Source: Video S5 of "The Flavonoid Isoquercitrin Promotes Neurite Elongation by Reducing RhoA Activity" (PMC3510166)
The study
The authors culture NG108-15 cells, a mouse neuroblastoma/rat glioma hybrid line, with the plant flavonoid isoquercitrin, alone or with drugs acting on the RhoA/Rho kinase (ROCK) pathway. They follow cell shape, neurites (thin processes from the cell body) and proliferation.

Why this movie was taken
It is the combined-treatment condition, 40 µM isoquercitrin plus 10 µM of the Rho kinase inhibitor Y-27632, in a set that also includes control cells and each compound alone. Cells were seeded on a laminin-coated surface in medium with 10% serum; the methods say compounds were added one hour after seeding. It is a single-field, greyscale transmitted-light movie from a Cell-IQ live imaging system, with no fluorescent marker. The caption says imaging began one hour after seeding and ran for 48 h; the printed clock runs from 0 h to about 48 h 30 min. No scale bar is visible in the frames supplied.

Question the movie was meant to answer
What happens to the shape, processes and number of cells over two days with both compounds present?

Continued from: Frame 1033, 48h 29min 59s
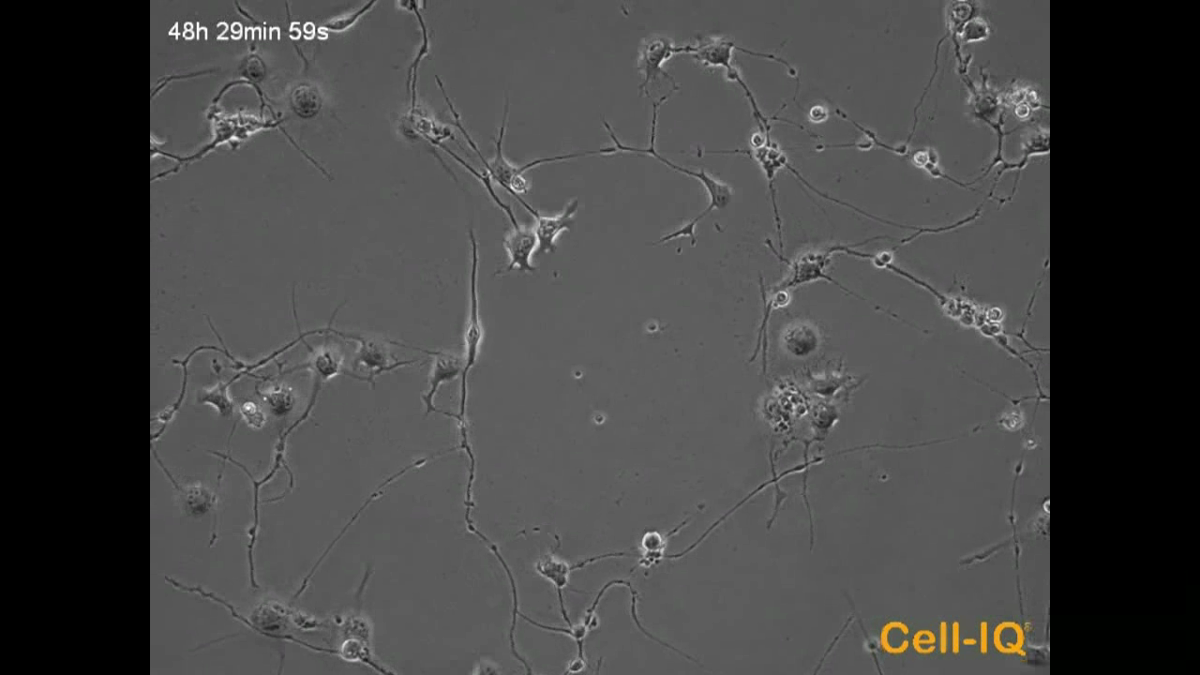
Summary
On laminin, NG108-15 cells balance adhesion, protrusion and microtubule support against RhoA–ROCK–myosin contraction. Y-27632 should weaken that contraction. At 0 h most cells were round or thinly spread. Flattened cells extended processes within 20 min, and clumped cells followed as they gripped the substrate. Early arms were unstable: between 20 min and about 3 h cells swapped, withdrew or crawled into them, so retraction was not abolished. By 2h40 long, slender processes were common and clumps were loosening. By 9h10 cells had dispersed into a beaded network, lengthened largely by bodies moving apart with their tails attached. From about 5h to 24h cells also divided repeatedly: they rounded, cleaved into two equal spheres and re-spread, as at 5h50, 7h30, 11h20, 14h, 15h50, 16h20, 18h30 and 22h10. From about 15 h to the end, cells regrouped, glided along anchored strands, left on lengthening links and sometimes returned; overstretched links broke. No clear division is seen after about 24h, while more bodies stayed round or lobed for many hours, probably arrested or dying, and some became processless discs. At 48h30 motile cells with long connections remained. Poor rear retraction under ROCK inhibition probably explains much of this architecture.

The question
For shape and processes the answer is clear: round or flat cells (0 h) become branched or spindle-shaped with long processes (2h40), then a dispersed, beaded network (9h10), and long processes persist at 48h30. Individual processes are often lost, and many are migration tails rather than committed neurites. For number, the answer is partial. Cells do divide with both compounds present, at least eight times clearly in this field before 24h, yet the population does not keep expanding: the share of the field covered by cell bodies is about 15% at 9 h and about 16% at 45–46 h. In the control movie the same share rises from about 10% to about 50%, with Y-27632 alone from about 8% to 29%, and with isoquercitrin alone from about 13% to 18%. Fewer late divisions, cell loss and migration out of view could all contribute. Area also depends on spreading, and each condition is one field with its own starting density, so this suggests restrained growth without proving how each compound contributes.

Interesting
1. Cells used processes as tracks, as when a flat body travelled out and back along one strand (about 27h40–34h40). Processes may guide migration as well as connect cells. I am fairly sure of the movement, less of its cause. Test: label nuclei, microtubules and membrane, then cut strands by laser or apply low-dose nocodazole.

2. Stretched links became beaded (clear at 9h10), and one severed shaft stayed in place from about 17h until a new process met it by 19h. Beads could be moving organelles, membrane drawn up by tension, or early degeneration. The beading is certain, its meaning is not. Test: image mitochondria, tubulin and calcium while pulling processes, and compare with unstretched ones.

3. Rounded cells had two fates. Some cleaved within about an hour or so, which shows that the furrow still works with Y-27632 present; others neither divided nor re-spread, and one at lower centre stayed round for nearly 14 h. The long-lived ones could be in mitotic arrest, detached or dying, and I cannot choose among these. Test: image a histone reporter with a caspase or membrane-integrity dye, and count multinucleate cells, because ROCK inhibition can disturb cytokinesis in other cells.

